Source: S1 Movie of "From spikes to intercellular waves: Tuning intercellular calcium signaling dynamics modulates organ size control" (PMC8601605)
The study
The authors combine live imaging of Drosophila larval wing imaginal discs with a computational model of cells connected by gap junctions, to ask what sets the pattern of calcium signalling across a growing organ and how it relates to organ size.

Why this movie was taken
It is one of a set of example recordings describing calcium activity in discs, here in a disc dissected from a third-instar larva and cultured ex vivo. nub-Gal4 drives the calcium sensor GCaMP6f (brighter when cytosolic calcium rises) and mCherry in the wing disc pouch, the region of interest. Single greyscale panel, presumably the GCaMP6f channel. The culture medium for this movie is not stated. The general methods give spinning-disc confocal imaging, 20x, three z-planes 10 µm apart, every 10 s for one hour. The file has 361 frames, which fits one hour, but the printed clock runs from 00:00 to 06:00 min, so the true time scale is uncertain. Scale bar 100 µm.

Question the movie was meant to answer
Does calcium change in the pouch during culture and, if so, where, when and over what area?

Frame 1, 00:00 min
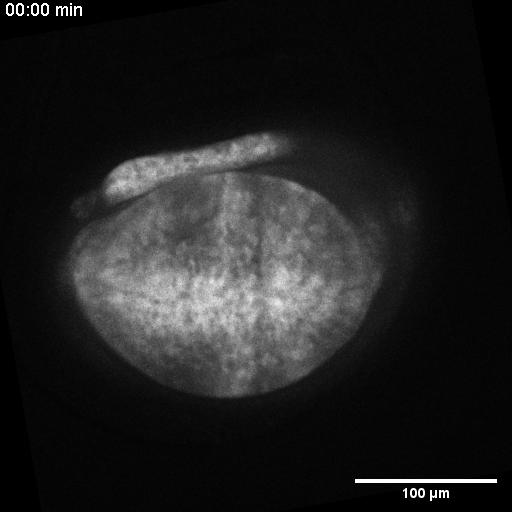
The wing disc pouch, a folded sheet of tightly packed epithelial cells that will become the wing blade, fills most of this view as an oval about 220 µm long. Its cells are coupled by gap junctions, built from innexins in flies. In this tissue, phospholipase C makes IP3, IP3 receptors release calcium from the ER, and SERCA pumps it back. Because IP3 and calcium can pass through the junctions, a rise may stay in one cell, spread to neighbours or cross the organ. The recording asks which of these happens in culture.

The pouch appears to be at a patterned baseline, with no isolated flashing cell or sharp wavefront. GCaMP6f is brightest in a broad band along the long axis, probably around the dorsal-ventral boundary, crossed by fainter bright and dark stripes that may follow the anterior-posterior axis. These suggest the tissue's patterning axes, but one frame cannot separate higher resting calcium from stronger nub-driven sensor expression or thicker, better-focused tissue. The fine mottling probably reflects cell-to-cell differences and dark nuclei or cell borders. The separate bright strip alongside is probably nub-expressing epithelium across a fold, near the hinge. Only changes over time will reveal signalling.

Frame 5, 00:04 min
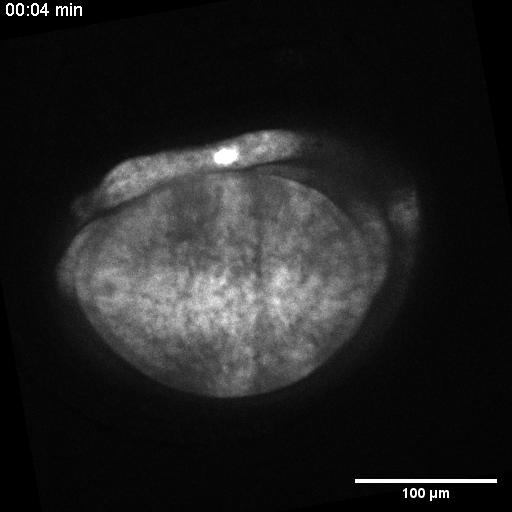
A small patch of epithelium across the fold, probably near the hinge, has sharply raised its cytosolic calcium, while the pouch stays at baseline. GCaMP6f there jumps within one frame interval, stays high to 00:04 and spreads from about 90 to 150 µm², reaching some 18 by 12 µm. Columnar pouch cells average 4.4 µm² at their apical face (PMC5317010). Cells here may be larger or seen obliquely, but a dozen or more neighbours are probably active, and the growth fits short-range passage through gap junctions. ER release is a likely source. IP3 need not trigger it, since local spikes in cultured discs resist 2-APB, which blocks IP3 receptors and store-operated entry (PMC5317010). Calcium entry through damaged membranes is an alternative in a freshly dissected disc.

No front leaves the patch along the strip, so the surrounding cells are not driven to release in turn. It has stayed high for about 3 s by the printed clock, or 30 s at the general-methods interval.

In the pouch, the band and stripes persist with no new spike, supporting a stable patterned baseline. The faint tissue appearing at its edges is probably a slight focus shift.

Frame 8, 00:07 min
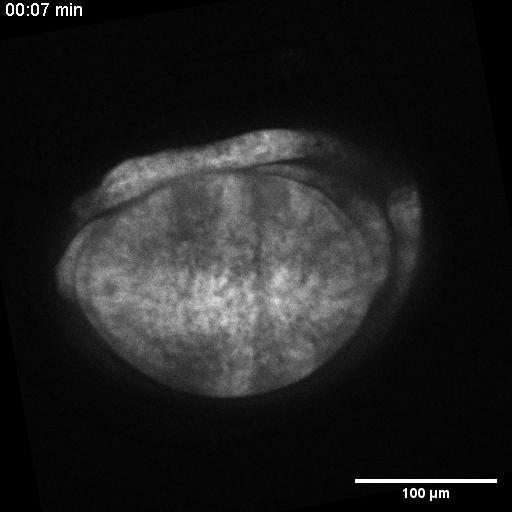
The active cells across the fold have cleared their calcium, completing a local transient without setting off a wave. GCaMP6f peaks in extent at 00:05, when the patch covers about 170 µm², shrinks to an elongated core of about 70 µm² at 00:06 and is close to the surrounding level by 00:07. The core is too large for one columnar cell, so a few late-recovering neighbours probably remain high, although display saturation could make a uniform decline look like shrinkage.

Recovery within about two frame intervals probably means that release stopped and SERCA refilled the ER, helped by plasma-membrane export and dilution through gap junctions. It argues against a lasting membrane leak, but not a small, quickly sealed injury. Local calcium bursts in cultured discs with reduced IP3 receptor last about 44 s (PMC4980486), so a 10 s interval fits this event better than the printed seconds.

The pouch keeps its band and stripes, with no new spike or front. The band has dimmed by about 15% while the nearby folded epithelium becomes clearer, so this is probably a continuing focus shift rather than a fall in calcium.

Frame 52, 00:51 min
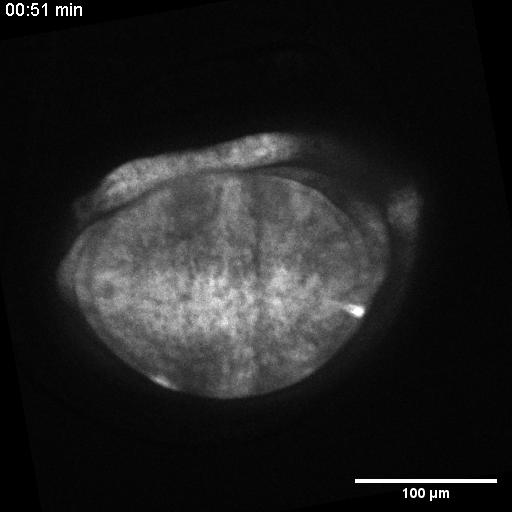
Cells within the pouch now spike, in small separate places rather than as an organ-wide response. The first is a spot about 6 µm across on the cross-stripe at 00:09, gone by the next frame. Another fires near one end of the band at 00:20, also for a single frame. At 00:27 two sites on the pouch margin about 150 µm apart rise together, and at 00:51 almost the same two fire together again: GCaMP6f is intense in a patch of about 15 by 9 µm near the band end and weaker in a thin streak along the margin. No raised calcium bridges them. Their repeated pairing may be chance, but a shared stimulus, such as strain along the margin, is possible.

The stronger patch tapers inward for another 10 µm or so. It may be tall columnar cells seen lengthwise where the epithelium curves, rather than calcium spreading through gap junctions; this single view cannot decide.

Across the fold, small groups fire repeatedly from 00:12, including at 00:36-00:38 and, over a longer streak, 00:39-00:43. Each ends by itself. A faint pouch spot also rises at 00:36. Elsewhere the band and stripes are unchanged, so most pouch cells stay below the threshold for release.

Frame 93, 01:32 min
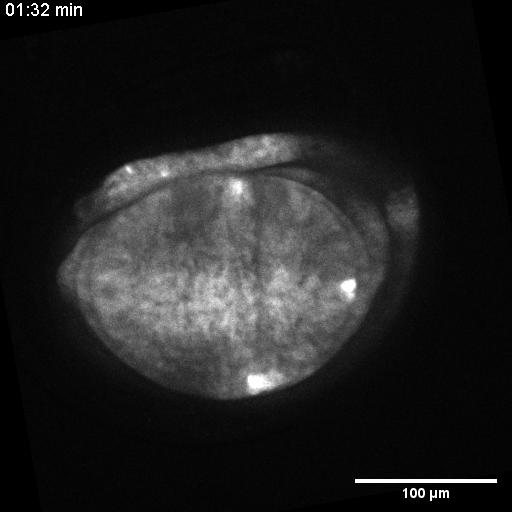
Groups of pouch cells keep spiking at scattered sites, and some now recruit neighbours over 20 µm or more, yet every response stays local. The margin group active at 00:51 first doubles in area by 00:54 and only then fades, nearly gone by 00:58. A group in the bright band fires from 01:06 to 01:13, shrinking around 01:09 and expanding again at 01:11, so its cells or their neighbours release twice. At 01:13-01:14 cells beside a dim region fire over about 280 µm² and are quiet by 01:15.

After a nearly silent pouch at 01:25, three groups 85-130 µm apart are active by 01:32, together covering about 4% of the pouch. The one on the cross-stripe is already shrinking, while the one at the margin has extended about 15 µm along the edge since 01:31. With apical faces of about 4.4 µm² (PMC5317010), each large group probably holds tens of cells. Bursts of up to about 50 cells that fail to become waves are known from discs with reduced IP3 receptor (PMC4980486). No raised calcium joins the three, so their overlap is probably chance, although a shared stimulus is possible.

The third site, near the band end, fired from 01:16, was quiet at 01:25 and fires again from 01:29. Across the fold, changing groups also spike, including a 30 µm streak at 01:05.

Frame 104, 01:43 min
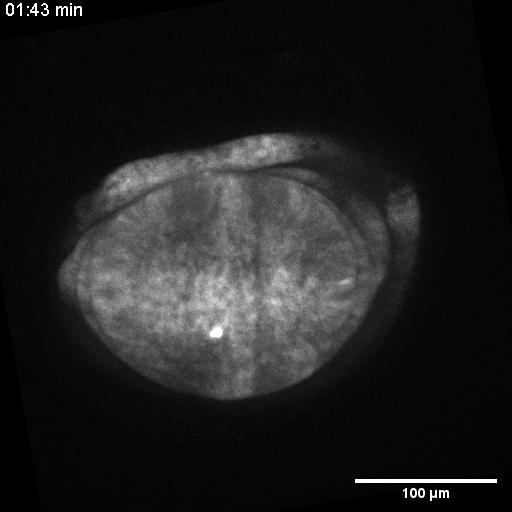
The pouch resets almost completely and then fires again at new sites, so its calcium activity is still local. The margin group active at 01:32 spreads into two lobes spanning about 40 µm at 01:33 and is off by 01:34. Such short-range advance fits passage of IP3 or calcium through gap junctions, but it dies out within two or three frames. The cross-stripe group has cleared by 01:33 and the band-end group by about 01:36. Cells therefore recover within a few frames, as expected if release stops and SERCA refills the ER.

A spot beside the band fires at 01:37 for one frame. Another, about 5 µm wide and probably one to a few cells, spikes in the band at 01:39 and is gone by 01:41. By then a third has fired about 55 µm away at the band's edge. It enlarges by about half by 01:43, perhaps by recruiting neighbours, though stronger signal in the same cells could look similar.

At the band-end site, a thin streak rises again at 01:43. This third episode since 01:16 suggests a persistently excitable spot, although neighbouring cells may be taking turns. Across the fold, a transient from 01:34 ends by about 01:37, and at 01:42 three separate sites flash.

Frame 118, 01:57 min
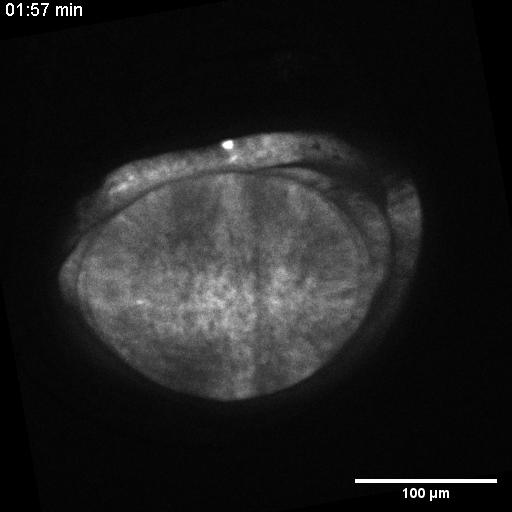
The disc keeps firing as single cells or small groups, each recovering within a few frames, in the pouch and in the epithelium across the fold. Both pouch sites active at 01:43 have cleared by 01:45. A tiny spot fires about 15 µm away at 01:44-01:46, followed by a patch at the band's edge that peaks at 01:48, fades at 01:49 and rises again at 01:51. These three sites lie within about 20 µm of each other, so messengers may have leaked through gap junctions and primed nearby cells, but no raised calcium bridges them and chance timing fits as well. The second rise of the last patch shows that cells, or close neighbours, can release again within two or three frames.

Meanwhile a group of about 100 µm² fires at the pouch margin at 01:47, where cells had also fired at 00:27 and 00:51. Another spot fires in the band at 01:54-01:55 and is gone by 01:57, when only a faint one remains elsewhere.

Across the fold, cells at one end fire from 01:50 at shifting positions, and at 01:57 an intense 8 µm patch appears mid-strip with a weaker partner 10 µm away, perhaps a coupled neighbour. Most cells stay at baseline, so release still fails to propagate.

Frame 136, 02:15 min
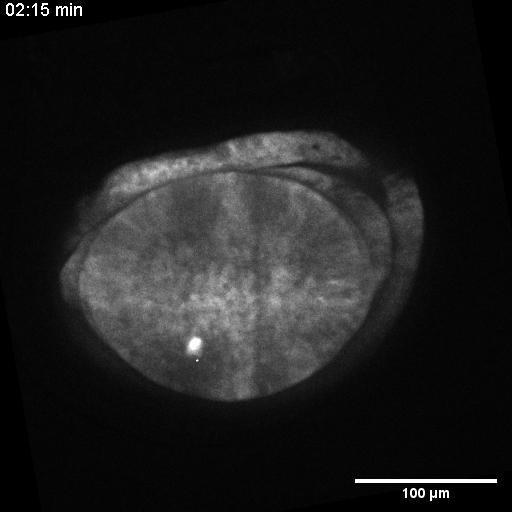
The disc fires a series of local spikes and then fires strongly in a dim part of the pouch that earlier spikes had mostly spared. At 02:00 three separate groups have raised calcium: a patch across the fold active since 01:59, a spot in the band, and cells at the far band-end margin. The spot continues the faint one at 01:57 and stays active to 02:04, longer than most pouch spikes. At 02:03 another site, about 7 µm wide, fires just outside the band, and a broad, weak rise appears beside the other dim region.

Both have cleared by 02:06. At 02:08 a group of about 165 µm² fires near the margin and fades within two frames, while a small site in the band stays active from 02:07 to 02:12. At 02:15 a patch about 11 by 13 µm, probably many coupled cells, is intensely active in the dim region. These cells clearly carry enough GCaMP6f to report strong release, so excitability is not confined to the band. A tiny speck about 11 µm away could be part of another cell or detector noise. Surrounding cells stay at baseline, with no sign of a wave.

Resting GCaMP6f in the pouch has fallen by about 14% since 01:30 while the folded strip brightened, probably a focus or tilt change rather than falling calcium.

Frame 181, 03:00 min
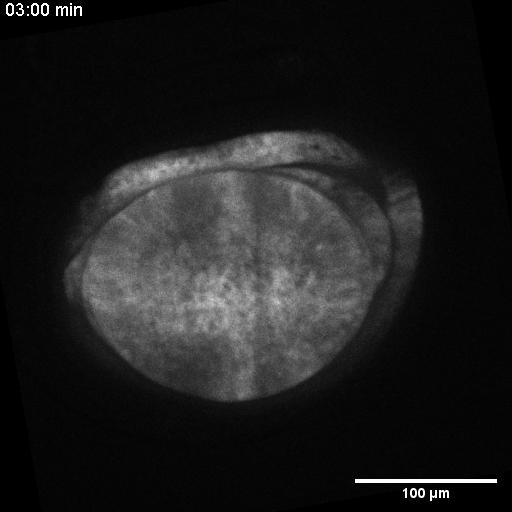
The disc keeps firing local spikes, often at the same places, and no wave develops. The intense group in the dim pouch region has cleared by 02:18. Meanwhile, near one end of the band, thin streaks rise at 02:16 and activity moves between neighbouring streaks before gathering into a patch of about 180 µm² by 02:19; it fades by 02:22. The streaks are probably tall columnar cells seen obliquely, and the hand-over fits short-range coupling or neighbours taking turns.

At 02:30 two sites about 36 µm apart are active: a patch about 17 µm long near the pouch margin and a 9 µm spot farther inside, which had also fired at 02:03 and 02:21. Both are quiet by 02:38, when cells at one end of the epithelium across the fold fire.

After a near-lull at 02:45, a group of about 17 by 12 µm in that epithelium releases strongly at 02:49-02:53. In the pouch, specks about 3 µm across flicker between 02:48 and 02:55 along some 20 µm of the stripe crossing the band. Their persistence over several frames makes them narrow profiles of single cells rather than detector noise. Their alignment may reflect weak coupling or chance.

By 03:00 nearly all cells are back at baseline, suggesting release and reuptake still balance without a lasting calcium rise.

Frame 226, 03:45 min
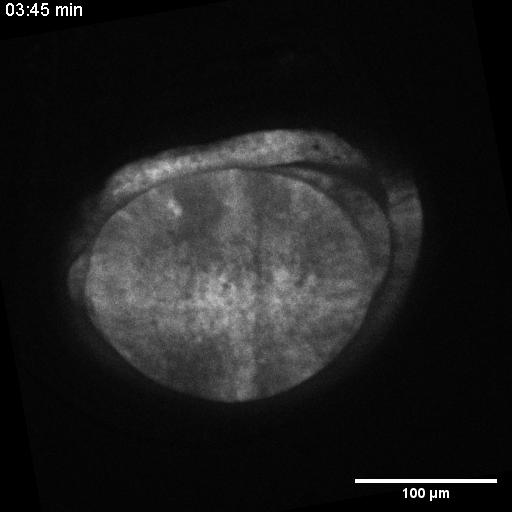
The disc keeps firing brief, local calcium transients, now including a large one at the pouch margin. At 03:26 a wedge of margin epithelium covering about 360 µm² rises and is quiet again in the next frame. It tapers inward, as tall cells seen lengthwise at the curved edge would, and probably includes tens of cells. At 03:40-03:43 a second margin group fires about 23 µm away, after a long quiet gap, so a continuous front between them is unlikely.

Inside the pouch, a spot beside the band fires at 03:26-03:27 and again at 03:29-03:30, and a group of about 150 µm² fires in the band at 03:37. Near one band end, streaks rise at 03:33 and again around 03:43, so that region stays excitable. At 03:45 a two-lobed patch about 14 µm long is active at the edge of a dim region, probably several coupled cells.

Across the fold, a spot about 5 µm wide near one end is active at 03:08, 03:15 and 03:30, shifting by less than 10 µm, but quiet at 03:22 and 03:38. Either the same cells refill their ER and release again, or close neighbours take turns. At 03:11-03:12 two larger groups also fire along this strip. Each release still stops locally, and most cells stay at baseline.

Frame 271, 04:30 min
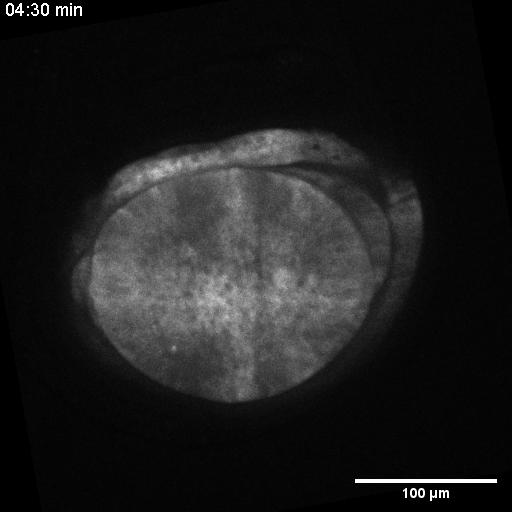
The pouch produces another short burst of local spikes and then thins to mostly small, single-site events, so release still fails to spread. The group active at 03:45 doubles to about 280 µm² at 03:46 and is off in the next frame, so it recruited neighbours but went no farther. At 03:52 a roughly 7 µm, two-part patch fires in the band, probably a few neighbouring cells. Two smaller spots fire 30-90 µm away, with no raised calcium bridging them.

At 04:00 a lobed patch about 10 µm wide is active in the dim region, 22 µm from the 03:45 site. It is probably several coupled cells, but the quiet in between argues against a continuous front. Other cells fire on the cross-stripe and in the strip across the fold, where a larger group is active at 04:03-04:04.

After a lull at 04:08, one small site fires at the band's edge at 04:15, others near the band's end at 04:21-04:22 and 04:26, and a 3 µm speck in the dim region at 04:30. In cultured discs, plain medium gives local spikes, and adding fly extract produces spreading waves that need IP3 receptors, whereas the local spikes do not depend on them pharmacologically (PMC5317010). These cells may therefore lack enough IP3 signalling to relay release, whatever starts each spike.

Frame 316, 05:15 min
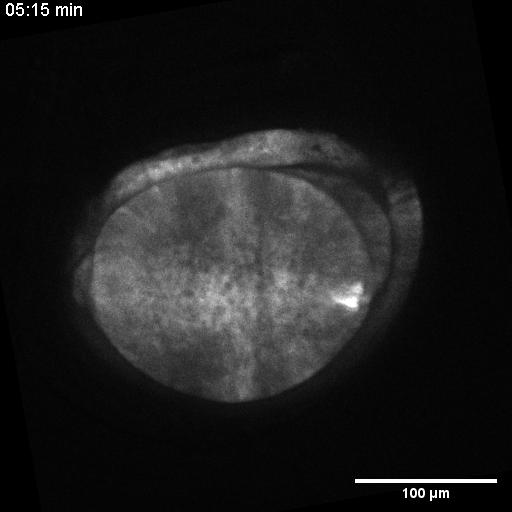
The pouch ends a run of mostly small, scattered spikes with one of its larger local releases, yet the response still covers only a small part of the organ. After a lull in the pouch at 04:38, a 7 µm spot and a larger patch about 20 µm away fire near one end of the band at 04:45 and are quiet by 04:52. Separate sites follow, including a two-part group in the band at 04:58-05:02 and a weaker patch at the margin at 04:59. One site outside the band is active at 04:52, quiet at 05:00 and faintly active again at 05:08, so its cells probably refilled their ER and released again.

From 05:13 thin streaks brighten near the band-end margin, and by 05:15 a lobed group spanning about 25 by 20 µm is intensely active there, roughly 12 µm from the larger 04:45 patch. Gap junctions probably recruited tens of cells, though tilted columnar cells would also look elongated here. The intervening quiet argues against a continuous wave between the two, and cells beyond the group remain at baseline.

This band end has fired again and again, as at 00:51, 01:32 and 02:19, while the opposite end has been much quieter. Its cells may be more excitable, or more strained or damaged where the tissue bends.

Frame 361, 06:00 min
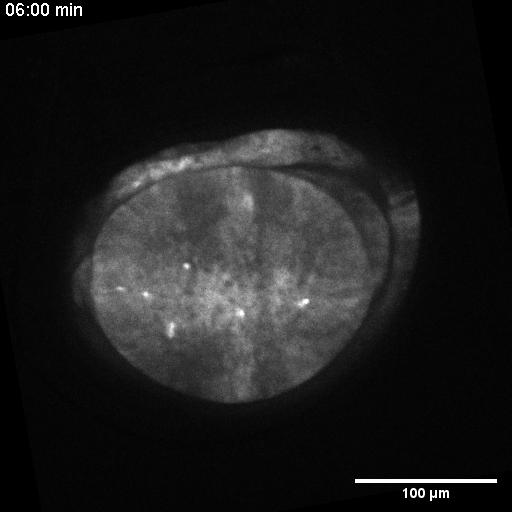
The disc ends with more pouch sites active together than in any earlier moment described, yet each release still stops locally. The large band-end group keeps firing after 05:15, is broadest at 05:17 and is off by 05:19. Two medium groups follow, beside the band at 05:23-05:25 and at the edge of a dim region at 05:27-05:29. In the band, a group about 15 µm wide then stays active from 05:40 to 05:48, about nine frames and far longer than most spikes. At 05:43 several other sites fire with it. Across the fold, a group fires at 05:52.

At 06:00 GCaMP6f is high in six small pouch sites, roughly 20-50 µm from their nearest neighbours, while a broader group on the cross-stripe that peaked at 05:59 is fading. No signal bridges them, so this is probably chance overlap, helped by frequent firing, though a shared stimulus is possible. One site below the band is active at 05:30-05:32, 05:45-05:48 and, on and off, from 05:54, and finally elongates to about 11 µm. Its cells probably refill their ER, re-fire and recruit neighbours through gap junctions.

Overall, calcium changes throughout culture as scattered, recurrent spikes, from single cells to groups of probably tens, that together never cover more than about 4% of the pouch, without a wave in any frame.

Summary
The wing pouch is an epithelium whose cells can release ER calcium, pump it back with SERCA and share small messengers through gap junctions. This is known from other work; GCaMP6f here reports only the calcium. The pouch starts at a patterned baseline (00:00), while cells across the fold give the first local transient, which clears by 00:07. The pouch spikes briefly at 00:09, 00:20 and 00:27, then from 00:51 fires continually at scattered sites. Most spikes last one to four frames and cover about 10-100 µm². A few groups recruit neighbours over 25-40 µm before stopping, at 01:13, 01:31-01:33, 03:26 and 05:15-05:18; with apical faces near 4.4 µm² (PMC5317010) they probably hold tens of cells. Firing grows more frequent, from about 12 detected pouch spikes in the first printed minute to over 110 in the last, without growing larger. The trigger is unknown: local spikes in cultured discs resist IP3-receptor block (PMC5317010), although bursts have also been read as failed waves with too little receptor activity (PMC4980486). Printed times are probably about tenfold too short, since companion recordings with as many frames carry a clock running to one hour.

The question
Yes: calcium changes in the pouch throughout culture, as brief, scattered local spikes. The first clear one is at 00:09, against the quiet frame at 00:00. They occur in the band, at the margin and in dim regions. Active cells cover at most about 4% of the pouch (01:32), about 2% at 06:00 when most sites are active together, and about 0.4% on average; no frame shows a wave. The 01:57 frame shows similar spikes across the fold. Where and how widely are answered clearly, when only in frame order, because the clock is uncertain. The movie does not test the mechanism, and one disc cannot show how typical this is. In a companion disc with gap junctions blocked by carbenoxolone, small spikes persist but only one covers more than 150 µm², against about thirty here. This suggests that spikes do not need coupling while larger groups do, though medium and disc differ.

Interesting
1. Firing is uneven: one end of the band holds about a third of pouch activity in 9% of its area (00:51, 01:32, 02:19, 05:15), against about 5% at the opposite end. Its cells may be more excitable, or strained where the tissue bends. Sure of the bias, unsure of the cause. Test: compare many discs, and both ends of each, with a membrane marker and controlled mounting.

2. Resting GCaMP6f keeps its band and stripes but dims by about 14% between 01:30 and 02:02, then stays nearly level. The strip across the fold brightens and the pouch loses sharpness at the same time, so focus or tilt explains this better than bleaching or falling calcium. Sure of the step, fairly sure of the cause. Test: normalise to mCherry and image full depth.

3. From about 02:00 one end of the pouch moves inward, shortening the long axis from about 207 to 197 µm, while the other end stays put and the short axis grows by a few µm. The epithelium may be relaxing or bending after dissection, which could alter calcium release. Low confidence, since tilt could explain it. Test: take 3D stacks with a membrane marker, with and without myosin inhibition, while counting spikes.

